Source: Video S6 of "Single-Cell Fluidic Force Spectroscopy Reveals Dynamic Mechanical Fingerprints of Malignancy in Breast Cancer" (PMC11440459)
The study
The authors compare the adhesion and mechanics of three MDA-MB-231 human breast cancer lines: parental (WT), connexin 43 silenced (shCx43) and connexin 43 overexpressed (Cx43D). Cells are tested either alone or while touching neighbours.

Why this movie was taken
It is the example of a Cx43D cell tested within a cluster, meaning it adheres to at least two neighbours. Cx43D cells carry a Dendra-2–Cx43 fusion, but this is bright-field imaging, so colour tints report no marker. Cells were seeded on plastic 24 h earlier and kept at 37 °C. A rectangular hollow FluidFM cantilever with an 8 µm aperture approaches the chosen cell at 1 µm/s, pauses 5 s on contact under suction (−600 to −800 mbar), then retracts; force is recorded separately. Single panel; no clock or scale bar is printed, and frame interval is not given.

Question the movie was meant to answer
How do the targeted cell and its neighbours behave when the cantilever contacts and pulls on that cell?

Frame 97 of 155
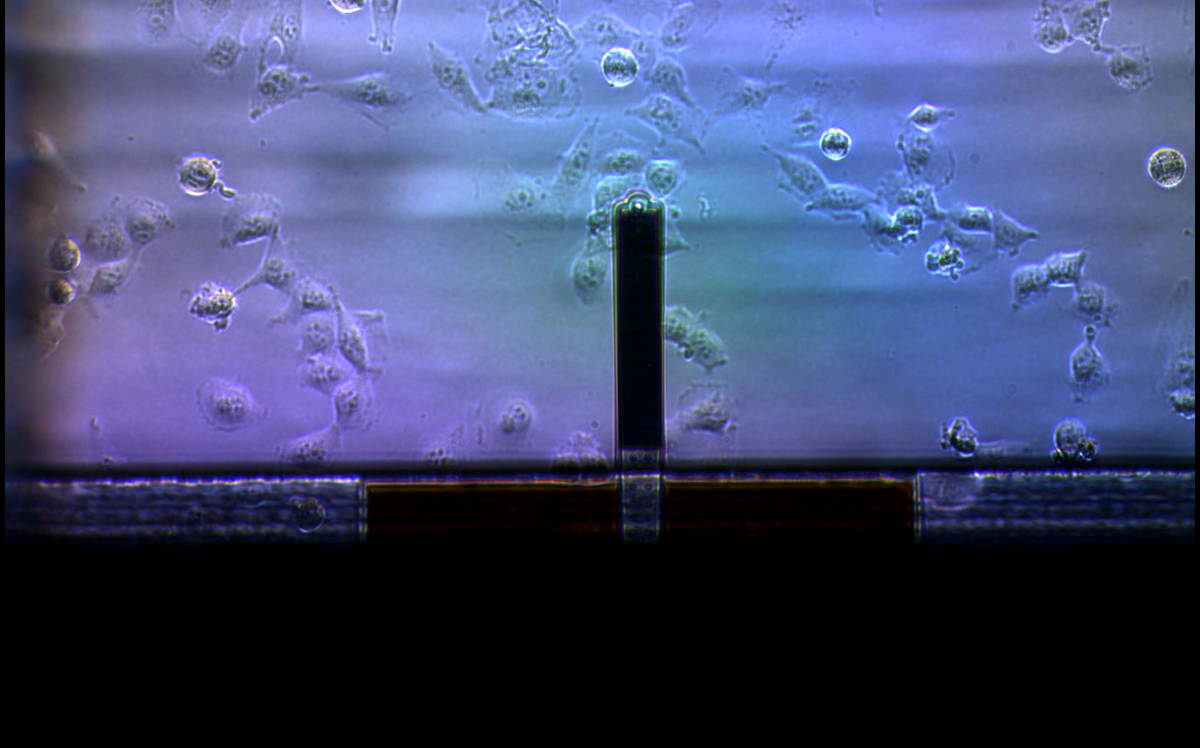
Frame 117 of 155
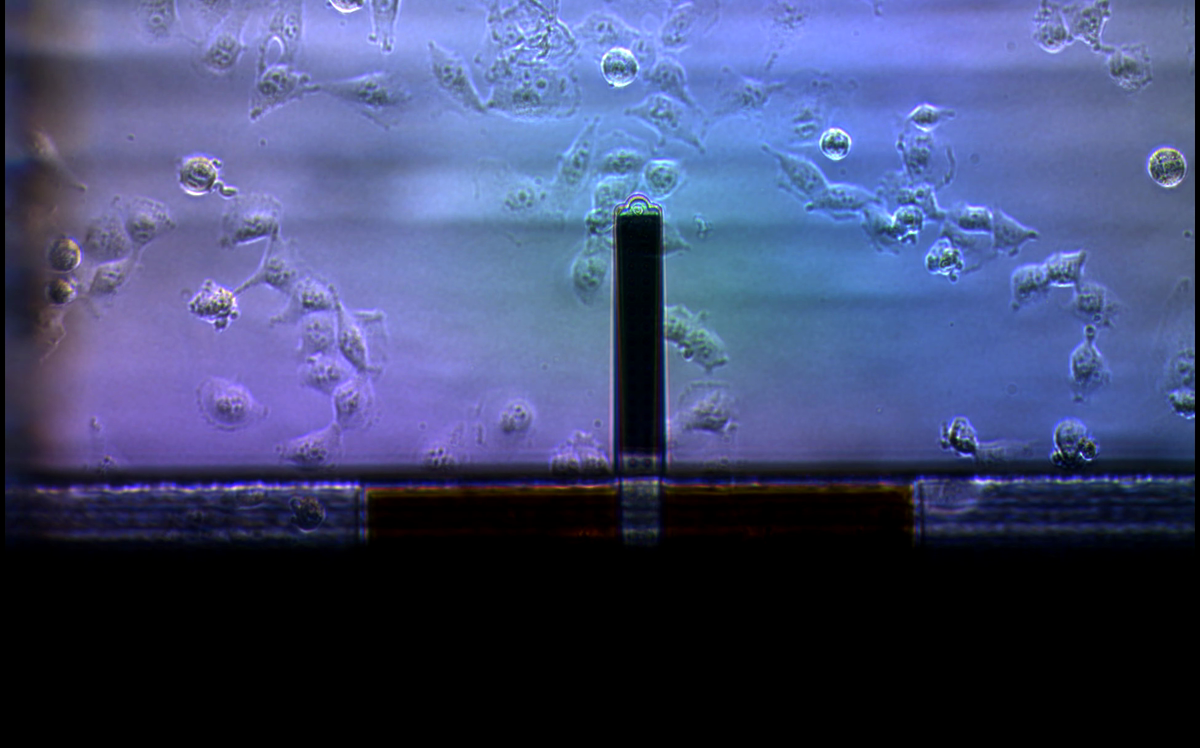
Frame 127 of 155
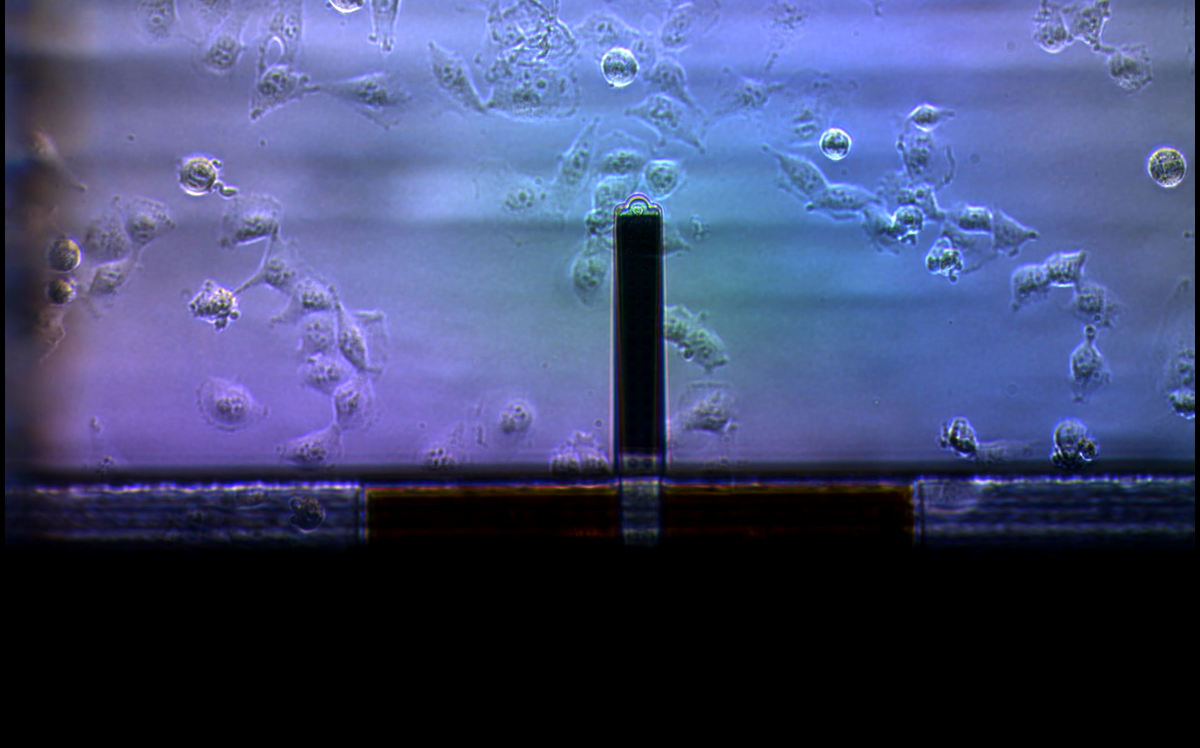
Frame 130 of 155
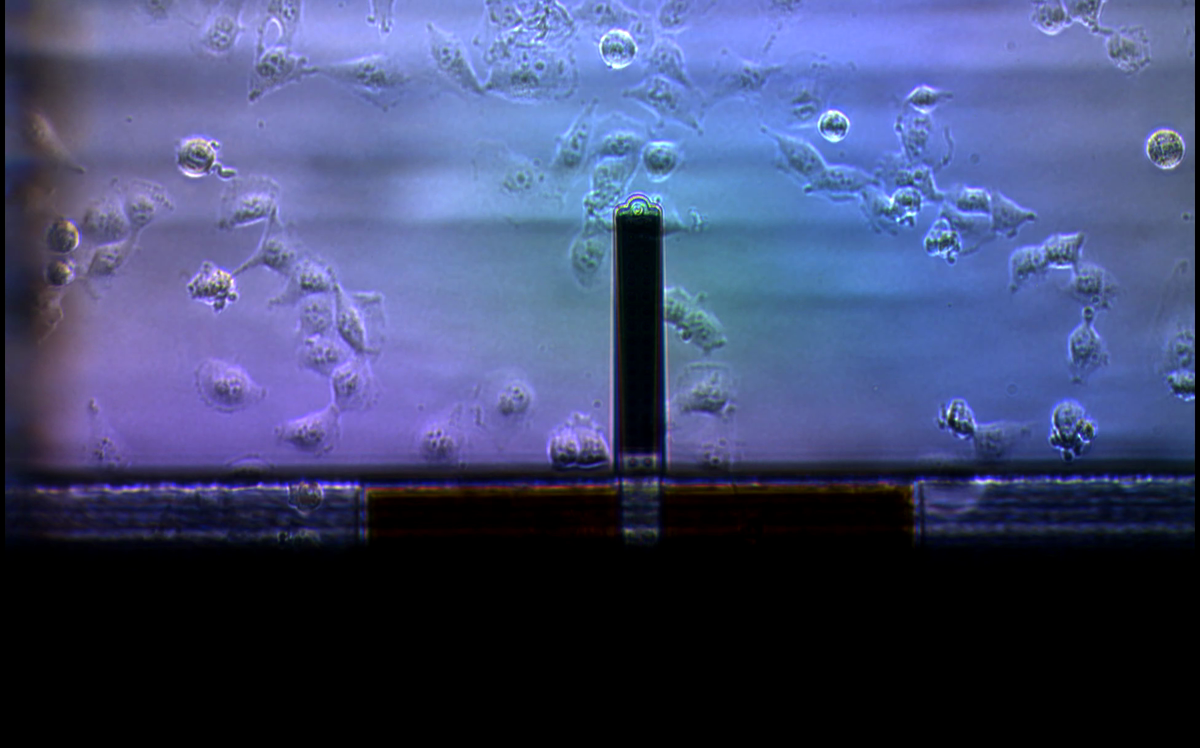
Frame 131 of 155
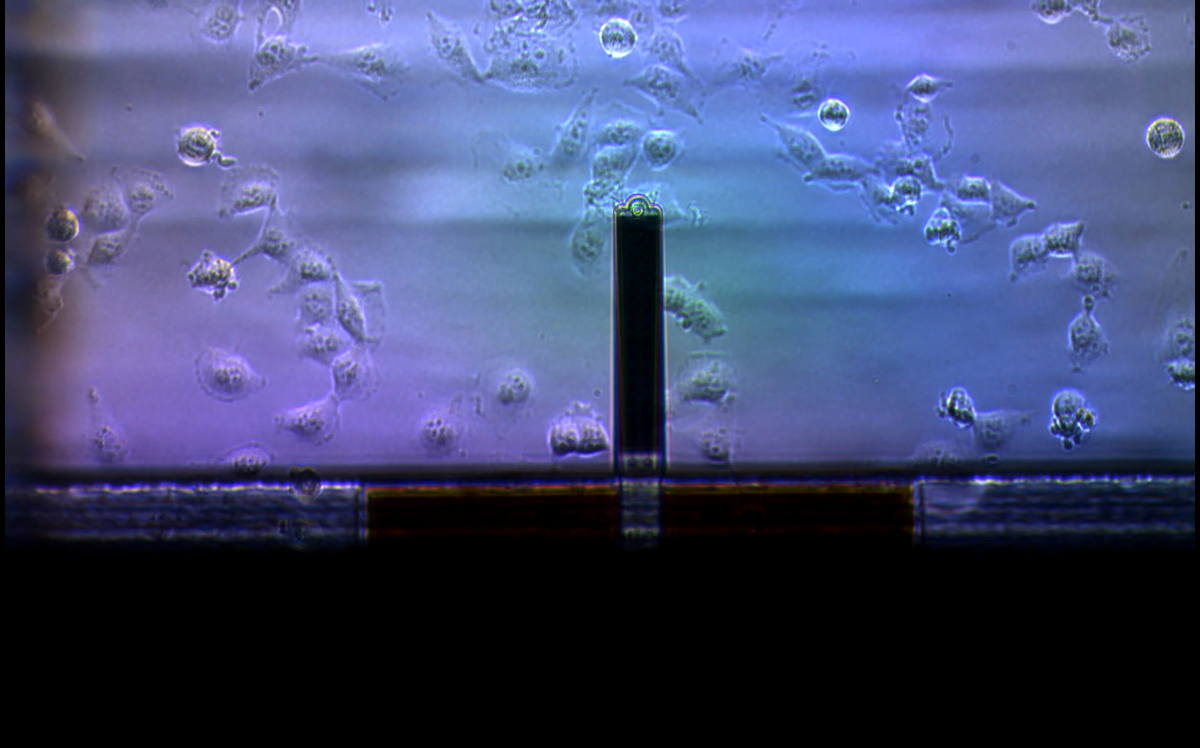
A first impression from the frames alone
A neighbour link tightens, then slackens in one frame step during the lift. Seen (per notes): the strand straightens at 98-101, then goes slack in a single step while the neighbour bodies move no more than about 1% of a cell length. Inference: load crosses a discrete tether and releases suddenly by junction rupture, tether slip or loss of a shared substrate anchor. It is the only visible sign of force transfer between cells, so it bears most directly on whether Cx43-rich contacts carry load. Alternatively, the strand is membrane drawn from the target, and only its geometry changed as the probe rose.

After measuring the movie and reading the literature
A cell strand tightens, then goes slack
In one movie, as a probe lifts a breast cancer cell from a cluster, a thin strand beside it pulls straight over about four frames and goes slack within one or two; a link along the same path is still visible afterwards, so a broken link was not shown.

What cannot be tested comes first: there is no force trace for this cell, no frame interval, no membrane label, and the decisive contact lies under an opaque shaft. The cause of the event is therefore inferred, from one strand in one movie.

What is seen is sound. As the probe rises (frames 96-111), a strand beside it goes from a bow of about 4 px to straight by frame 101, then is bowed by about 3 px at 102. A third, coarser method shows the same reversal with smaller amplitude. Among 300 static edges measured in the same frames, 7 jump by 3 px or more, so the step is unusual, not unique. Static cells do not change sharpness, neighbours move by at most tenths of a pixel, and the probe edge moves one way only. The codec updates in groups of three frames, so 'one frame' means one to two.

The strand is there before the probe arrives, running from the granular junction to the left end of the lower cell. The aperture sits over the slender upper cell, which is largely gone afterwards; the lower cell stays. A link along the same path is visible at frames 131-155. The simplest account is that the departing cell tugged this process through contact with the lower cell and then let go. Three results count against a tidy version: the link is hard to follow at frames 107-117, the later link is thicker and more bowed than the original, and a granule on the target's other side moves gradually rather than in one jump. Breakage with a new filament on the same path, or slip of a hidden substrate anchor, remain possible.

The first reader's stronger claim, that this bears on connexin 43, is untested. In 0 of 3 other movies opened is such a strand visible, so there is nothing to compare.

The paper says cells detach with multiple rupture events and shows force curves and a schematic of a stretched cell tied to its neighbours, but not this strand. The nearest work, PMC5385528, already reads serial force peaks in monolayers as junction and substrate ruptures. What is left as new is one filmed instance of load apparently reaching a neighbour's process and being released. The next test is to align the raw force curve with frame 102 and label the membrane.

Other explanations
1. The strand or its junction end broke (about 15%). For: abrupt; weak continuity at 107-117. Against: junction moves <=0.4 px; a link is seen on the same path at 127-155.
2. A hidden substrate anchor of the lower cell's left process slipped (about 15%). For: would slacken it; later bow is larger. Against: the lower cell body and right tip stay put; its contact under the shaft cannot be seen.
3. Membrane drawn from the target, or a strand on the probe (about 5%). Against: present before the probe arrives. The new filaments at 102-127 could be of this kind.
4. Optical or codec effect near the probe edge (about 10%). For: the strand runs into the bright edge fringe; 7 of 300 static edges show jumps of 3 px or more by this measure; third-frame codec grouping. Against: reversal seen by three measures, static cells unchanged, probe edge moves one way.
Cx43 role: untested; no matched strand in the other lines.

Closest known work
Nearest: PMC5385528 (opened, passages): FluidFM detachment from endothelial monolayers; small force peaks are attributed to progressive loss of substrate adhesions and rupture of intercellular junctions, with videos. Same: method and serial-release idea. Different: the passages read do not follow a visible strand or neighbours. Left as new: one filmed strand beside the target that tightens and slackens.
PMC10103301 (opened, passages): FluidFM with synchronised traction imaging of isolated cells; residual substrate deformation outlasts force return. Different: no neighbours.
PMC12996985 (opened): protocol for a cell on a monolayer; no match for tether, neighbor, rupture or strand.
PMC8190030 (not opened, listing only): cadherin rupture forces by AFM.

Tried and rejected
Stage drift and focus change: rejected. Codec keyframe: step is not at one, but timing is limited. Snap-back of the tip: none seen; at 2 N/m a few hundred nN bends the tip only about 0.2 um, so this says little. Block search for similar steps in four movies mostly found drifting particles, and is not usable as a detector. First whole-frame registration after the stage moves failed (frames 131-155) and was replaced by a local search. Alignment with the force curve cannot be run: no raw curve for this cell, no frame interval. First impression that no cell was removed was withdrawn.

